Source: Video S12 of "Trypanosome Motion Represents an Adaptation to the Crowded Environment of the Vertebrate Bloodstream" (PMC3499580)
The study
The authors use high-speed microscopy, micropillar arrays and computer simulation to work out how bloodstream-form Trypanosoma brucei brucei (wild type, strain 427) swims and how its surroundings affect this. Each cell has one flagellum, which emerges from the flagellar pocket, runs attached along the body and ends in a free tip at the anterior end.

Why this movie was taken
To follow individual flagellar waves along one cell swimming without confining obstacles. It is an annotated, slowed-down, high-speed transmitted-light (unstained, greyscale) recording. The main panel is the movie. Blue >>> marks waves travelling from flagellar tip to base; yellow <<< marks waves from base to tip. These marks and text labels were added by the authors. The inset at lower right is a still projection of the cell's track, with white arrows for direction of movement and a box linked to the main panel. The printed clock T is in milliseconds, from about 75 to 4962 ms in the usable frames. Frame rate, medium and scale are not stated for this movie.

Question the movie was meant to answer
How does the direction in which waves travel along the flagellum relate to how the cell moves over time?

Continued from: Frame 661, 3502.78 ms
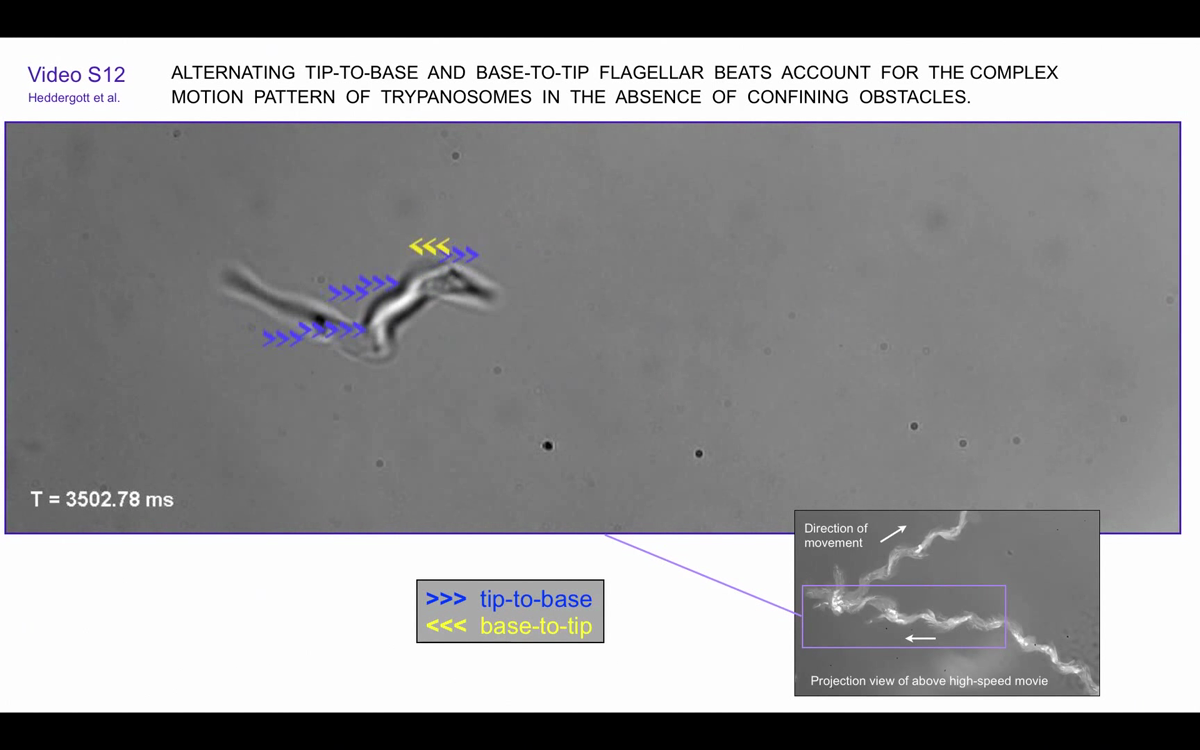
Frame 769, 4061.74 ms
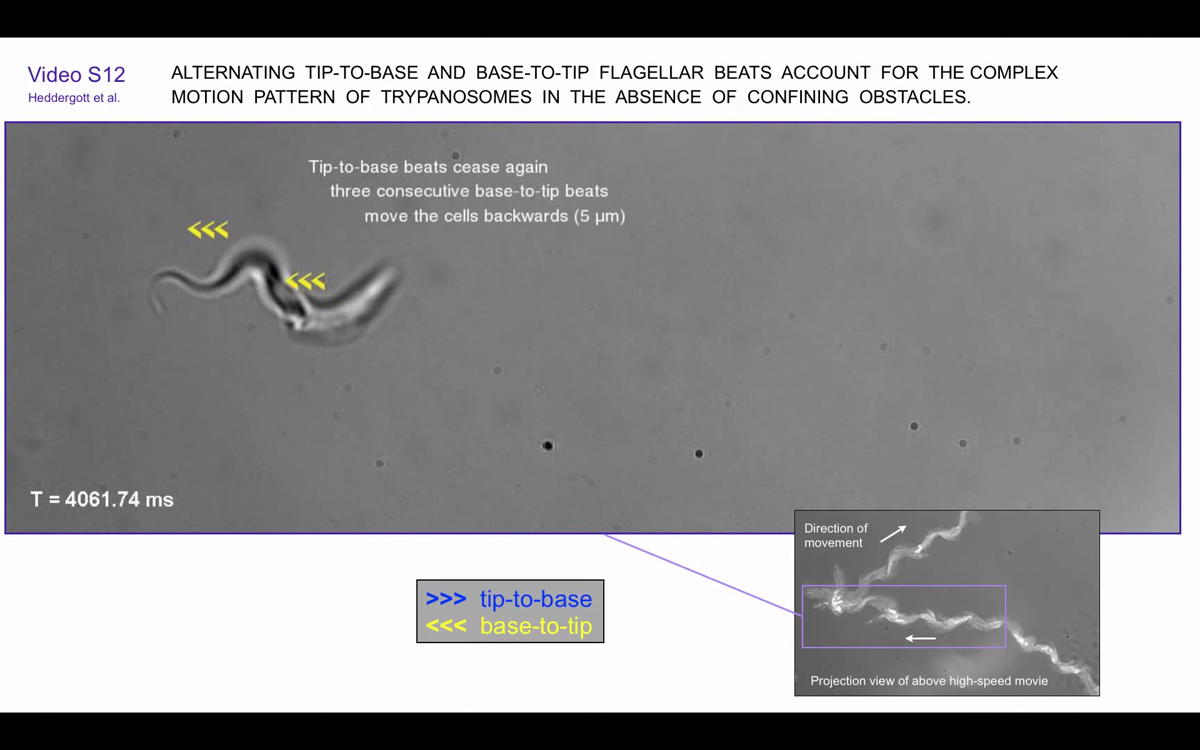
The cell ends its run and backs up again, because tip-started waves give way to base-started ones. The marks fall from a dense forward train at 3590 ms to two by 3689 ms and none after about 3875 ms, while base-to-tip marks rise to three by 3925 ms. The cell still advances with only two forward waves marked, so a dwindling train can sustain propulsion.

The tip nearly stalls after about 3776 ms, while the posterior gains until 3875 ms, when the last forward wave is marked; foreshortening probably contributes, since a bright anterior segment then suggests tilt. By 4062 ms both ends have moved posterior-first by roughly an eighth of the cell's projected length, with the tip curled.

The last forward mark disappears just after meeting the leading counterwave, which continues to the tip and is then gone. That favours one-sided cancellation, though the forward wave may simply have faded. New counterwaves appear roughly 250–385 ms apart, again slower than forward beating. The cell now occupies the compact turning region, but the posterior has not taken the departing heading.

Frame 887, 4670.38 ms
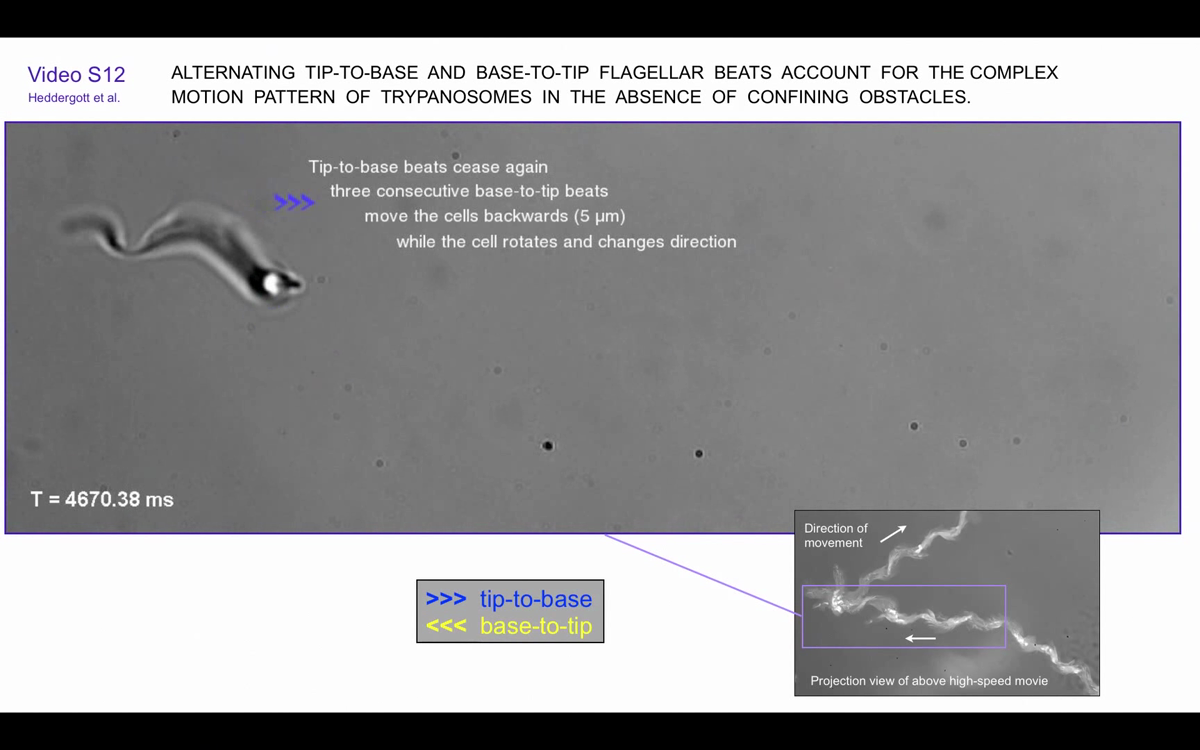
The cell stops backing and resumes a tip-first run because its last base-started wave leaves and tip-started waves return. One base-to-tip wave is marked at 4161 ms, where the anterior curls into a hairpin, and the mark is last seen near the tip at about 4198 ms. The posterior end retreats about an eighth of the cell's projected length, stopping at about 4211 ms, then moves forward after the first forward wave is marked at about 4273 ms. Forward marks rise to three by 4397 ms, and by 4484 ms two of them bunch just ahead of the thick body, as before.

During the handover the anterior stands nearly perpendicular to the posterior, bent toward the departing track's side. The new waves then straighten the cell largely back onto its incoming heading, tilted only slightly that way, so the change of direction named in the caption is not yet complete.

After 4571 ms the tip gains little, and the bright posterior kink stays put while the rear shortens into a knob. That is probably rolling toward the optical axis rather than travel.

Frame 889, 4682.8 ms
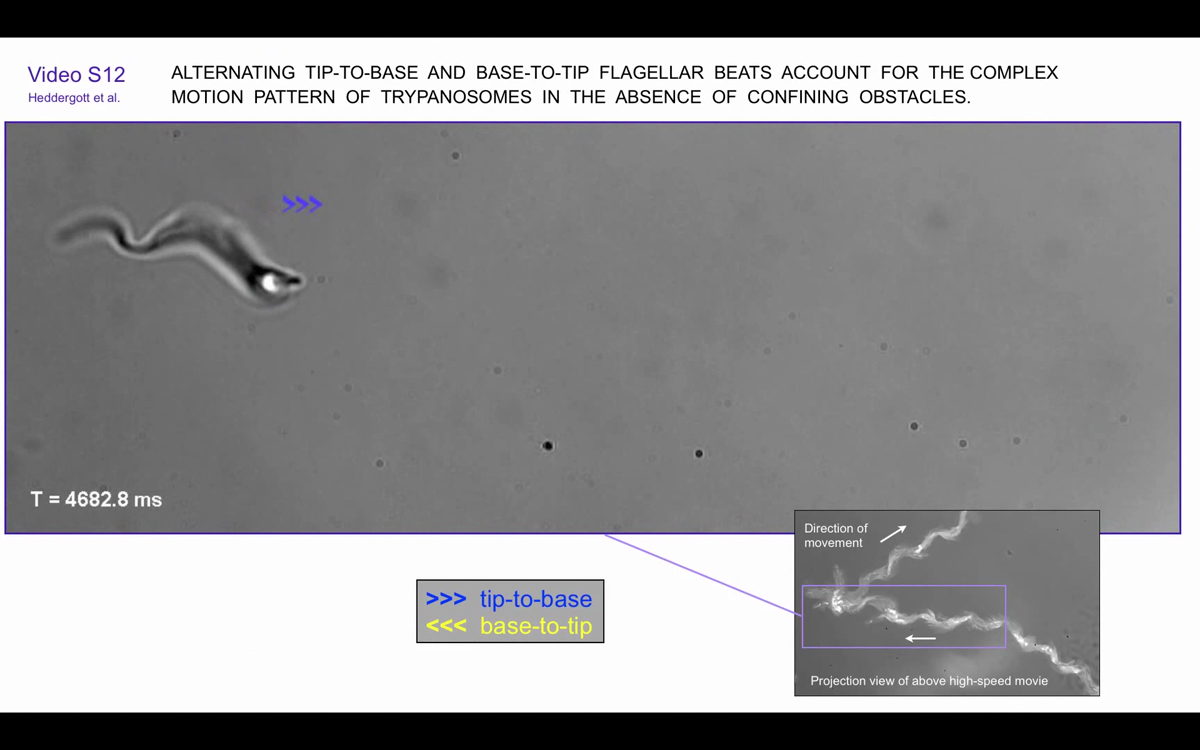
The cell remains in its tip-driven state, with tip-started bends running along the thin anterior. In 12 ms, about a quarter of a forward beat, the crest nearest the tip moves roughly 1 µm toward the base. The trough behind it shifts less, so the bend between them steepens, as if waves slow where they meet the thicker body. The free tip reaches outward and swings sideways, probably starting the next bend.

The posterior knob stays put, but 19.5 µm/s predicts only about 0.24 µm, so this does not show a stall. The heading has not changed either, although the caption announcing the turn is now gone.

The only marked forward wave has drawn level with the posterior end, though its mark lies several micrometres to one side and no distinct bend is visible there, so it is weak evidence for travel along the full body. The moving anterior bends carry no marks, so earlier notes leaned too heavily on missing marks as evidence that waves had died or merged.

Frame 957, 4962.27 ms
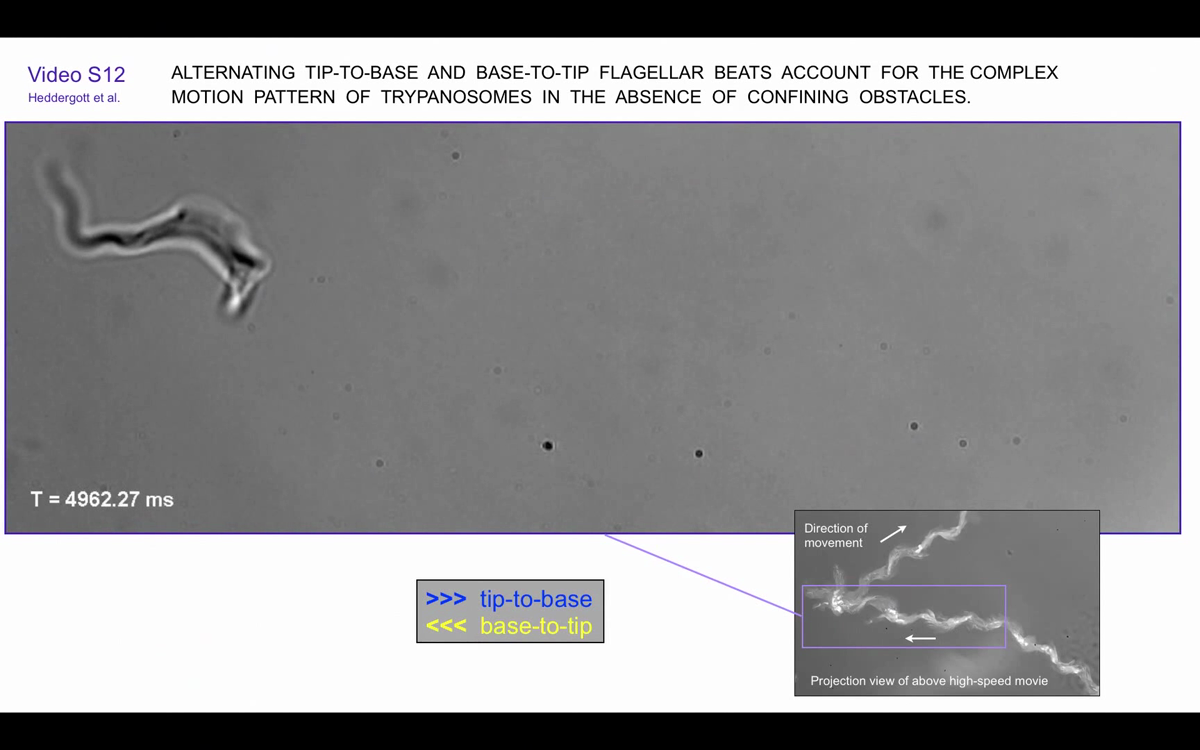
The cell starts its turn by steering with its flexible anterior while the thick body lags. The anterior third first stands nearly perpendicular to the incoming heading at about 4770 ms, then again from about 4869 ms, carrying the tip sideways by about a third of the cell's projected length by 4906 ms. At 4962 ms it still points toward the departing track's side, whereas mid-body moves little and keeps nearly its old orientation.

No waves are marked, but bends can be followed from the tip toward the body at roughly 45–85 µm/s, starting at about 4695, 4745 and 4832 ms. The beat thus stays tip-started while the anterior swings. After about 4900 ms the last bend stalls and shifts slightly tipward, so the wave direction at the very end is uncertain.

The posterior turns end-on around 4745 and 4857 ms, yet extends to the same side at 4807 and 4962 ms. A steady 2 Hz roll should not do this, so earlier notes probably credited rolling too fully; passing waves may also flex the posterior.

Across the movie, tip-to-base waves accompany runs, base-to-tip dominance accompanies backing, and handovers coincide with strong anterior bending. The whole body's turn remains unfinished; only the inset shows the new path.

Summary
This trypanosome swims by bending its body with an attached flagellum, and viscosity allows no coasting. Tip-started waves, at about 19 Hz by the authors' figure, push fluid rearward and carry the cell flagellar tip first from 75 to about 1500 ms. One base-to-tip wave, marked from 422 to 733 ms, halves the cell's speed and holds up the tip at about 500–730 ms without reversing it. Tip-to-base waves are last marked at about 1490 ms, and forward motion ends by about 1510 ms. With only base-to-tip waves marked from 1503 to 2112 ms, the cell backs up by about 6 µm and its anterior curls. Tip-started waves return at about 2124 ms, while older counterwaves are still travelling, and forward swimming resumes after a jog. A second switch, with the last forward wave marked at 3875 ms, gives backing until about 4211 ms; forward waves are marked again from 4273 ms and the cell moves forward. From about 4757 ms the flexible anterior swings toward the departing track while the thick body lags. Rolling probably contributes to the changing profiles, but a single view cannot separate it from bending.

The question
Partly answered. Tip-to-base waves accompany tip-first runs (75, 1204 and 3490 ms), and base-to-tip waves alone accompany backing (1503–2112 ms, and about 3900–4200 ms). The association repeats over two switches, and each time forward motion ends within a few tens of milliseconds of the last marked forward wave. Direction is not all-or-none: at 1204 and 3490 ms both kinds are marked, yet the cell advances, so the prevailing direction seems to matter. Strong anterior bending accompanies handovers, but the first produced only a jog. The final turn is unfinished at 4962 ms; no waves are marked there, although visible bends run tip to base until about 4900 ms, and the new path appears only in the inset. This is one cell; much of the wave direction rests on the authors' marks, and causation is inferred from mechanics.

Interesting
1. Opposing waves coexist on one flagellum (1204, 3490 ms). Some seem to pass each other and others disappear on meeting, and some counterwaves are first marked at mid-body. This could mean several initiation sites or partial reflection. Coexistence is fairly sure, the mechanism unsure. Test with fast 3D tracking of a labelled axoneme or paraflagellar rod, and with docking-complex mutants, which shift the balance of beat directions in *Leishmania* (PMC11971395).

2. New base-started waves come at roughly 4–7 Hz in the first backing and 3–4 Hz around the second, against about 19 Hz forward, yet each moves the cell about 1.2 µm by the authors' figures, similar to a forward beat. A 5 Hz base-to-tip beat is reported for another backing *T. brucei* (PMC4752354). Backing may be slow mainly because waves are rare. Moderately sure, since few waves were counted. Test by measuring displacement per wave in many cells, and by varying calcium in permeabilised, reactivated cells.

3. The thin anterior swings first and the thick body follows (2112, 4962 ms), so stiffness differences may make it a steering hinge. The lag is visible, but steering is a guess. Test with 3D imaging through complete turns and simulations with altered stiffness.

